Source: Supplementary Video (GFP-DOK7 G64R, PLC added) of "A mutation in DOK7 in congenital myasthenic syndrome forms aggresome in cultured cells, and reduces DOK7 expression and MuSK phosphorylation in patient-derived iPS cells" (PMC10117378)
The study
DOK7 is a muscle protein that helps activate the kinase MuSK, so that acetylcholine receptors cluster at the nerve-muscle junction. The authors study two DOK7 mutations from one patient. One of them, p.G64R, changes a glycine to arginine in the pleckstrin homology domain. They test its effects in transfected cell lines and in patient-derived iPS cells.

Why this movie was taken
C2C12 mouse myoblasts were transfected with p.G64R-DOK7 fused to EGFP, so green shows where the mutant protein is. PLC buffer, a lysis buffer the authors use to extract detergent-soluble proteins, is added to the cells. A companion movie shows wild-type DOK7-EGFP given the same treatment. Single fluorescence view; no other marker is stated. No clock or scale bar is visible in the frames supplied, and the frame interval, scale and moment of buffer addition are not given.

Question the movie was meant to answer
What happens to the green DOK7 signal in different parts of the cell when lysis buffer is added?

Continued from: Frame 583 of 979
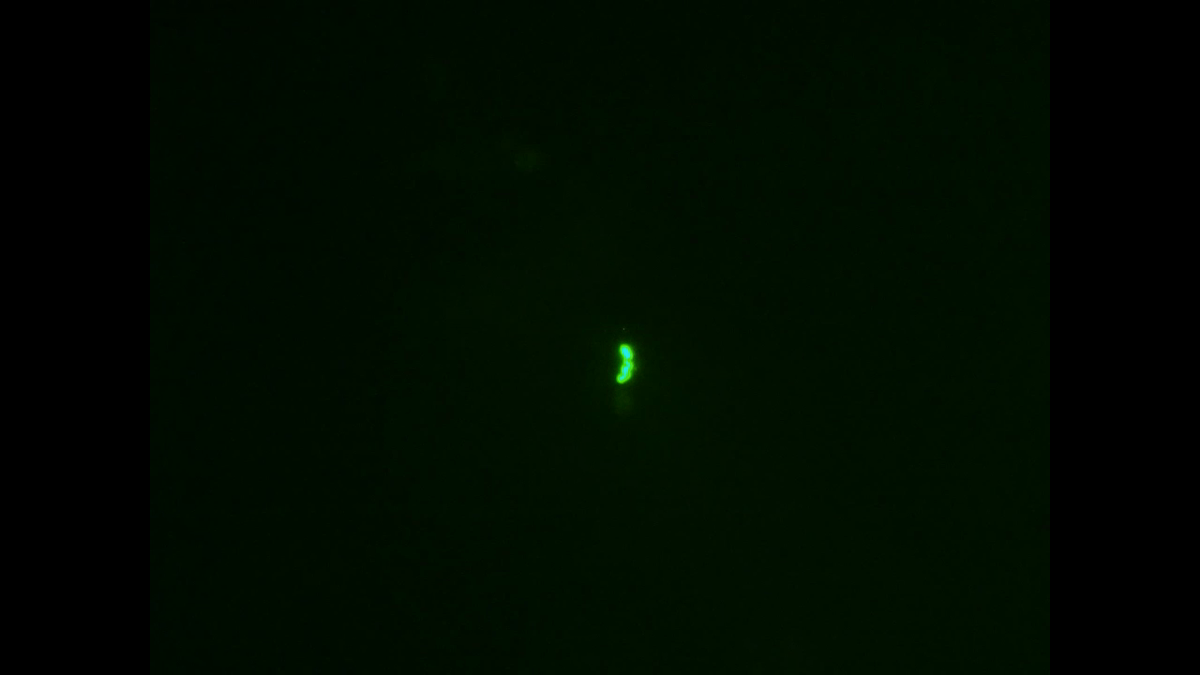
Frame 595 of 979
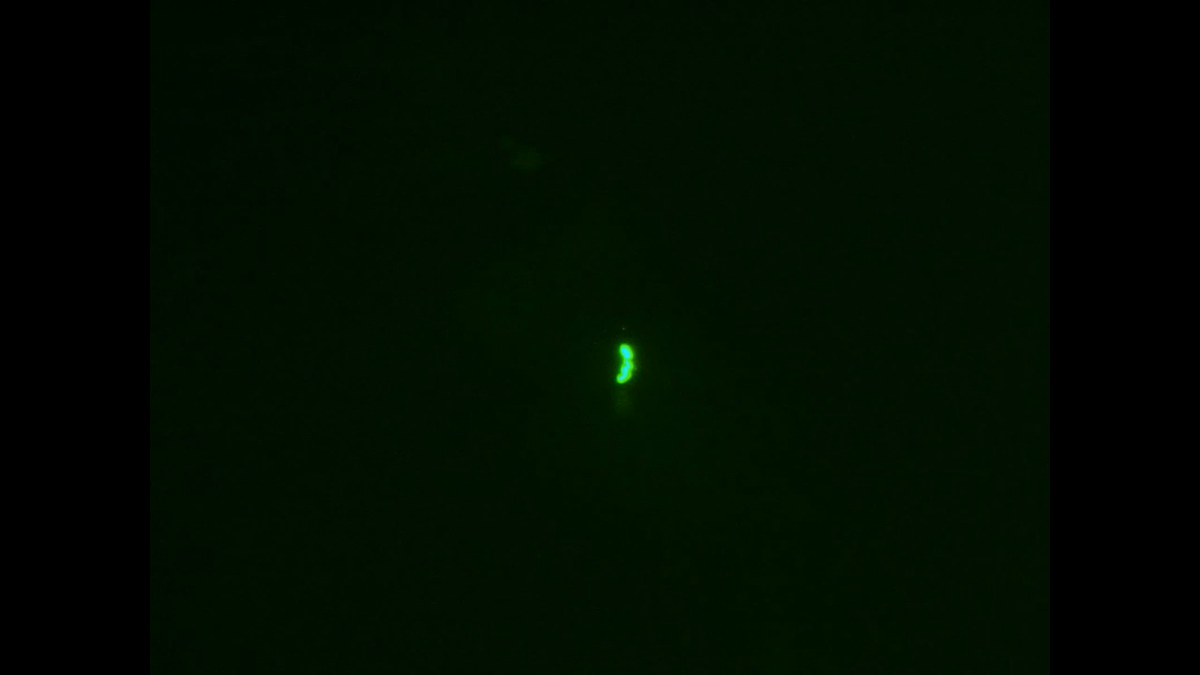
The extracted myoblast did not visibly change: its perinuclear DOK7-EGFP deposit keeps the same outline, curve and place, with the bridge between its clumps intact and the tiny spot beyond its upper end still fixed. The clipped core in the lower clump looks slightly more continuous, but that is within the image's flicker and does not show protein packing together or being added.

A broad, patchy haze appears around the cell and fades again while the deposit loses nothing visible. It has blocky edges and comes and goes with compression, so it is not evidence of a second release of DOK7. The faint lobe and distant neighbour likewise persist without a trend. The resistant pool is therefore still holding on this short timescale, as expected for aggregated or scaffold-bound protein, but the wait is too brief to exclude very slow dissolution or to separate those two explanations.

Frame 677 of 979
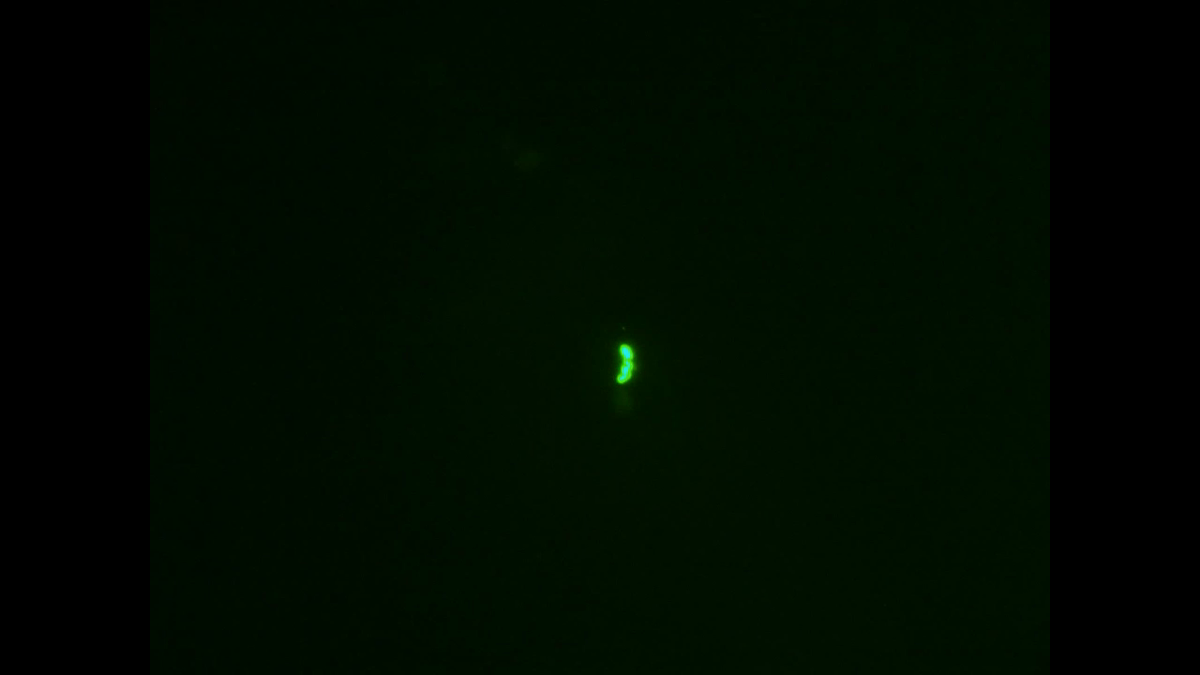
The extracted myoblast is still holding its resistant DOK7-EGFP: the perinuclear deposit keeps its length, curve and position, with no clump detaching and the tiny spot beyond its upper end still fixed. The clipped core looks slightly slimmer and more notched in the lower clump, but most of that only undoes the brief display brightening that began the interval; compared with just before it, the unclipped signal is lower by about one percent. Any slow loss of loosely bound protein is therefore very small here and cannot be told from mild bleaching.

The surrounding medium also darkens slightly, first far from the cell, and this too returns it to its level before that brightening. It follows the display or compression and does not report released DOK7-EGFP dispersing. The faint lobe and distant neighbour remain just visible. The longer wait modestly strengthens the case for tightly packed or scaffold-bound protein without telling the two apart.

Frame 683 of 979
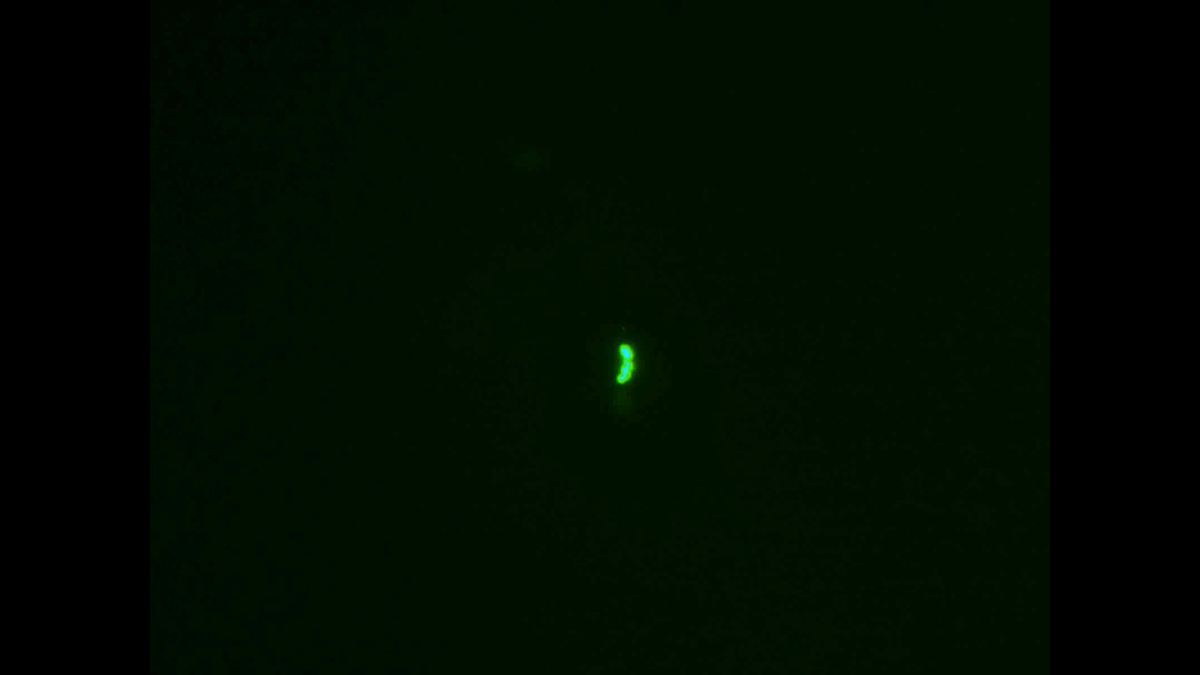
The extracted myoblast did not visibly change: its perinuclear DOK7-EGFP deposit keeps the same length, curve and clumps, and the tiny spot beyond its upper end stays in place. The clipped core in the lower clump looks a little smoother and less notched than a moment ago, but so brief a swing does not show protein joining or leaving its surface.

The medium on the far side of the cell brightens in one step, together with a blocky haze around the deposit. DOK7-EGFP released from the deposit would be expected to spread outward while its source shrank, yet the deposit loses nothing, so compression explains the step better. The faint lobe and distant neighbour remain barely detectable. The resistant pool is still holding, but so short a wait cannot tell aggregation from scaffold binding.

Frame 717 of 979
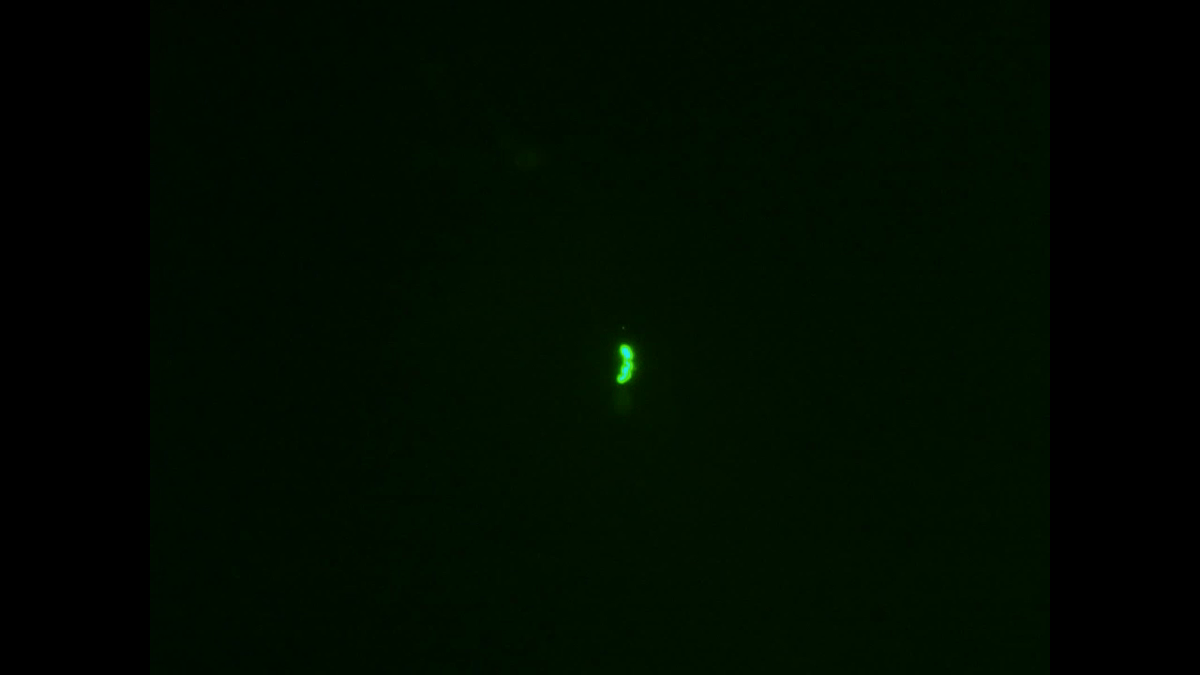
The extracted myoblast did not visibly change: its DOK7-EGFP deposit keeps its length, curve and place beside where the nucleus lay, and no clump separates. The clipped core looks slimmer and more notched again, especially at the bridge between the clumps, but it has swung both ways over recent intervals, so this is not evidence of protein leaving. The tiny spot beyond the upper end looks clearer yet has not moved, and the faint lobe and distant neighbour persist.

A broad haze appears around the cell late in the interval and is gone again by the end, while the deposit loses nothing visible. DOK7 newly released into the medium would be expected to spread and dilute outward from a shrinking source, so compression of a very weak background is more likely. The resistant protein therefore still behaves as tightly packed or scaffold-bound, with very slow dissolution not excluded.

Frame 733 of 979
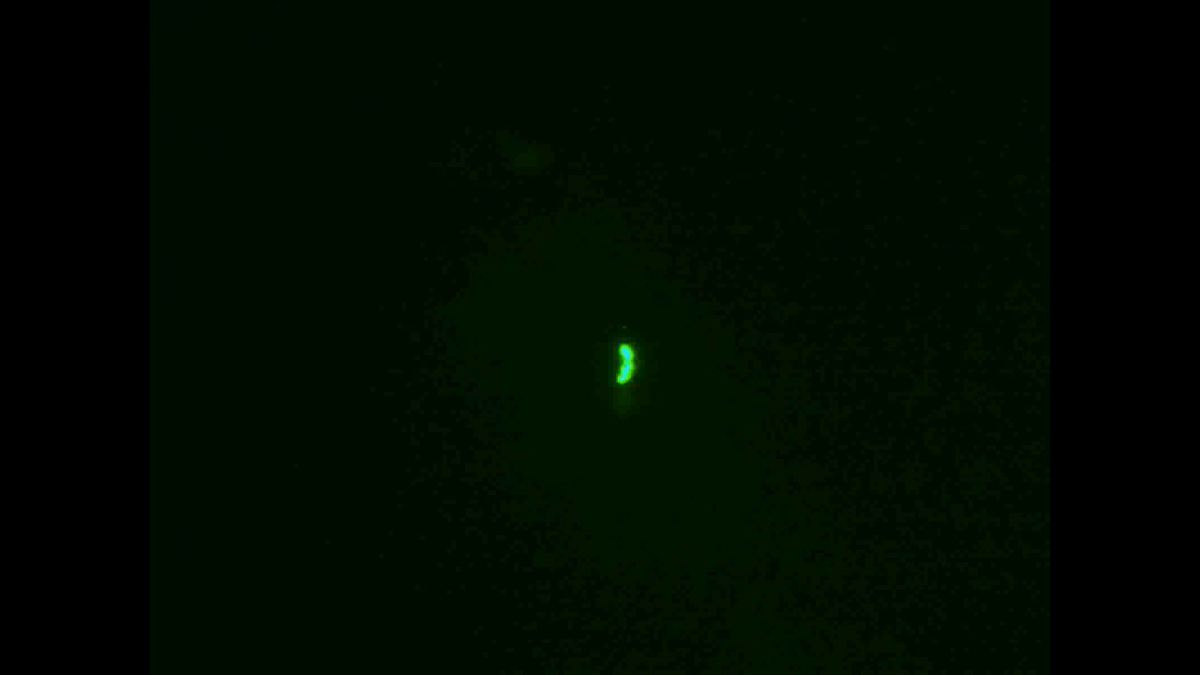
The extracted myoblast did not visibly change: its perinuclear DOK7-EGFP deposit keeps the same length, curve and position, and the bridge between its clumps remains unbroken. The bridge and lower clump look fuller and less notched at the end, reversing the slimmer look of the last note, so neither swing shows protein leaving or joining the deposit. The tiny spot beyond its upper end, the faint lobe and the distant neighbour all persist.

A broad haze appears abruptly around the cell at the end, with blocky edges and no matching loss from the deposit. Compression probably carves it out of a weak, smooth background of stray light or dilute released DOK7-EGFP, so it does not show a new release. The resistant pool is still holding, as aggregated or scaffold-bound protein would, but this short wait adds little and cannot separate those explanations.

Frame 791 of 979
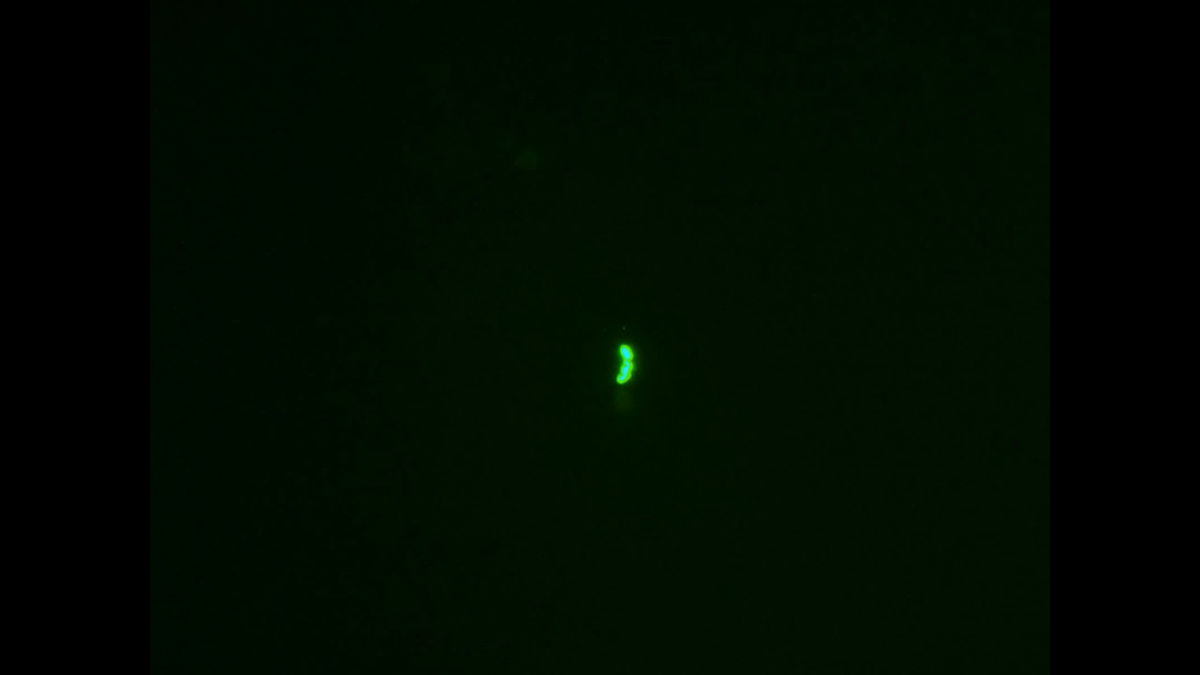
The extracted myoblast is still holding its DOK7-EGFP deposit: the crescent keeps its length, curve and place, no clump detaches, and the tiny spot beyond its upper end stays fixed. The faint lobe and distant neighbour also persist without a trend.

The clipped core now pinches almost apart at the bridge, while unclipped signal still joins the upper and lower clumps. This notched look recurs through most of the interval, so the fuller bridge I reported last time was probably compression smearing. The bridge therefore seems to hold less DOK7 than the clumps, or to be thinner, as expected if several packed inclusions are joined together. Slow loss or bleaching could have brought the bridge just below clipping, but a trend is not established.

A patchy haze comes and goes without loss from the deposit, so it shows no new release. Tight aggregation and scaffold binding remain equally possible.

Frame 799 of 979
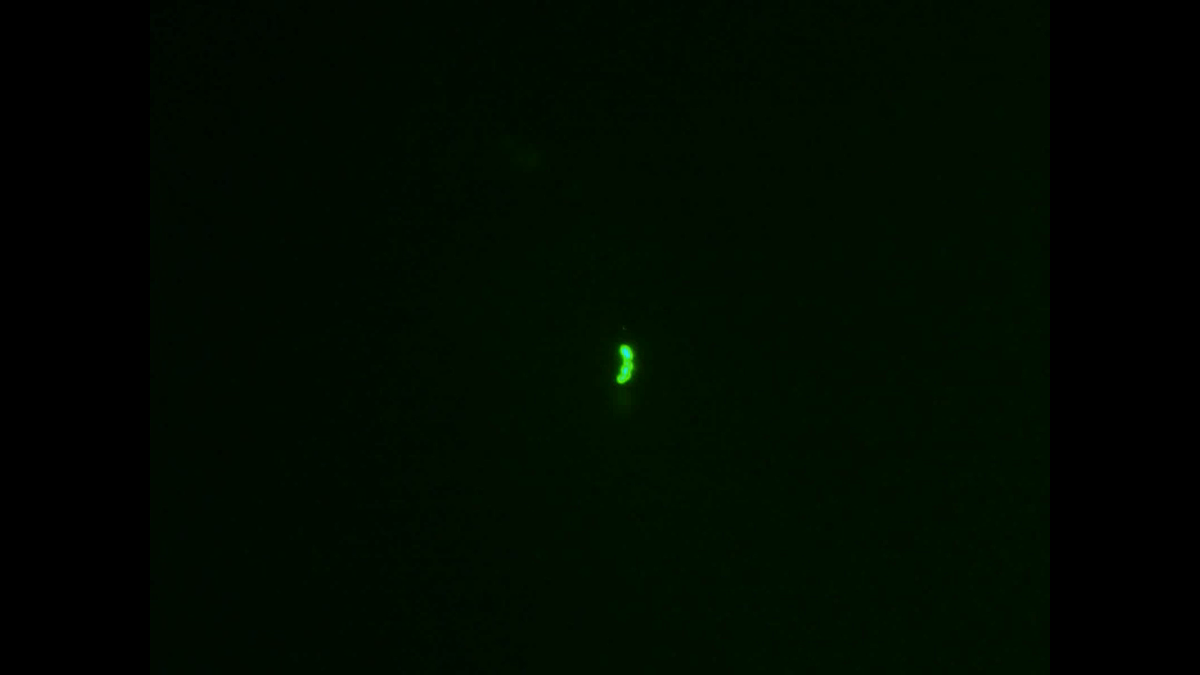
The extracted myoblast did not visibly change: its DOK7-EGFP deposit keeps the same length, curve and position, and unclipped signal still joins the upper and lower clumps. The clipped core shrinks slightly at the bridge and in the lower clump, but only in the last moment and together with a slight darkening of the medium and a blurring of the faint lobe and distant neighbour. Detergent pulling protein from the deposit would not be expected to dim all of these in one step, so a compression or display shift is the likelier cause.

The tiny spot beyond the upper end looks dimmer but stays in place, so it too remains held. The bridge still appears to be the part with least DOK7, yet it has not parted. The resistant pool therefore continues to behave as packed or scaffold-bound protein, though so short a wait cannot exclude very slow dissolution.

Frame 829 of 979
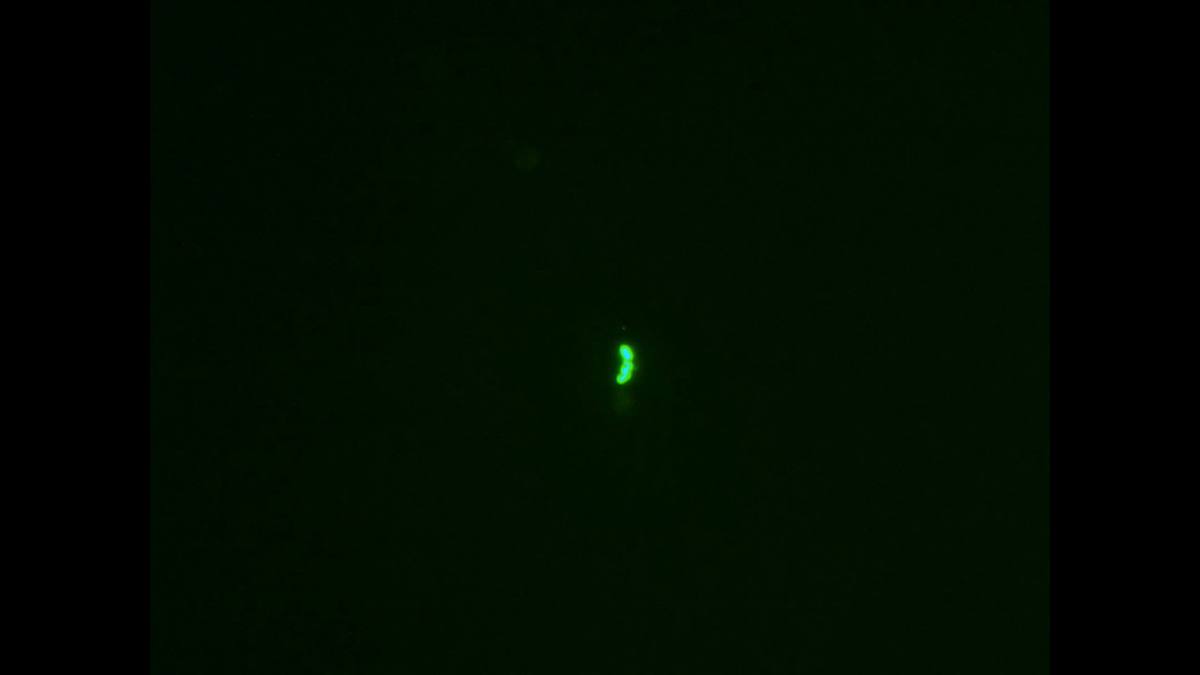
The extracted myoblast did not visibly change: its perinuclear DOK7-EGFP deposit keeps the same length, curve and position, with its clumps still joined at the bridge. The clipped core, the tiny spot and the faint lobe all look clearer again, undoing the dimming of the last note. Protein lost to detergent, or EGFP destroyed by bleaching, would not be expected to come back in a permeabilised cell, so that dimming was a display or compression effect.

The core fills out in both clumps but stays pinched at the bridge, which supports the bridge being thinner or holding less DOK7 rather than being eroded. A faint shoulder on the outer side of the lower clump is easier to see, and could be a small attached clump that was blurred before; nothing is seen leaving. The resistant pool still fits packed or scaffold-bound protein, and the frames cannot choose between them.

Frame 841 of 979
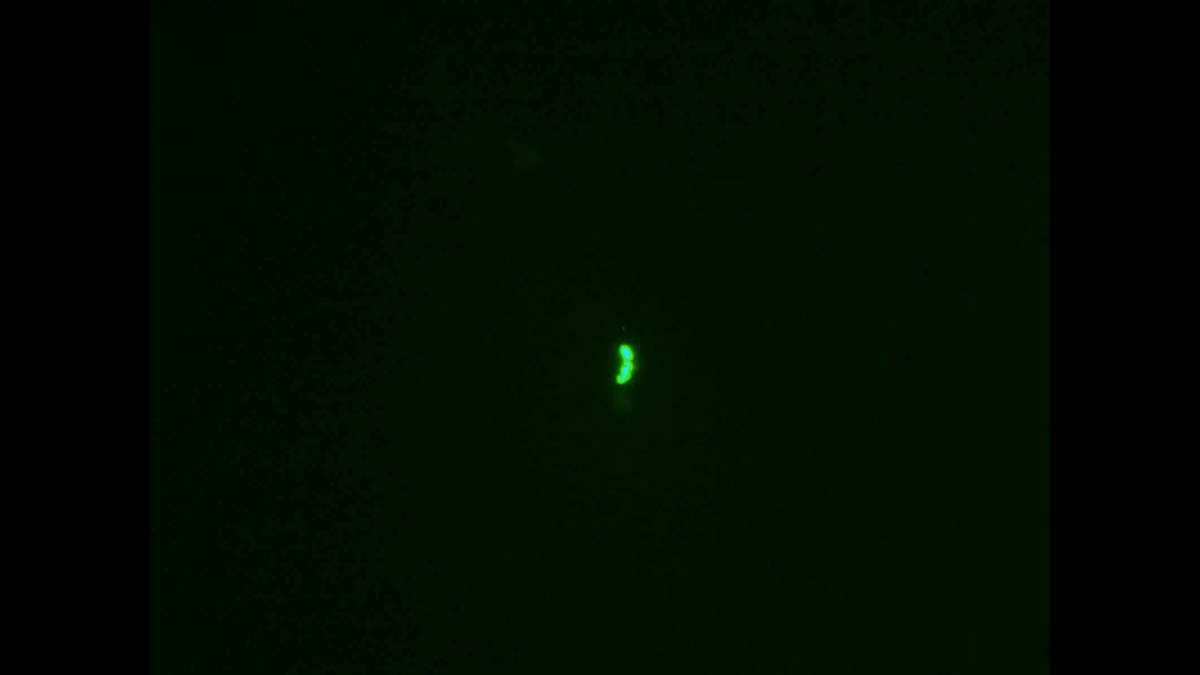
The extracted myoblast did not visibly change: its perinuclear DOK7-EGFP deposit keeps the same length, curve and position, its upper and lower clumps stay joined, and the tiny spot beyond the upper end remains fixed. The bridge and lower clump look smoother and less pinched at the end, and the faint lobe turns blocky at the same moment, so this is compression smearing rather than protein filling the bridge.

The shoulder I described on the outer side of the lower clump stays visible through most of the interval and blurs only at the end. That mildly supports a real attached clump that detergent has not freed, though it is near the limit of what the image resolves. The medium far from the cell also darkens in that last step, without any matching change in the deposit, so it says nothing about released DOK7. The resistant pool still fits aggregated or scaffold-bound protein, and this short wait cannot separate them.

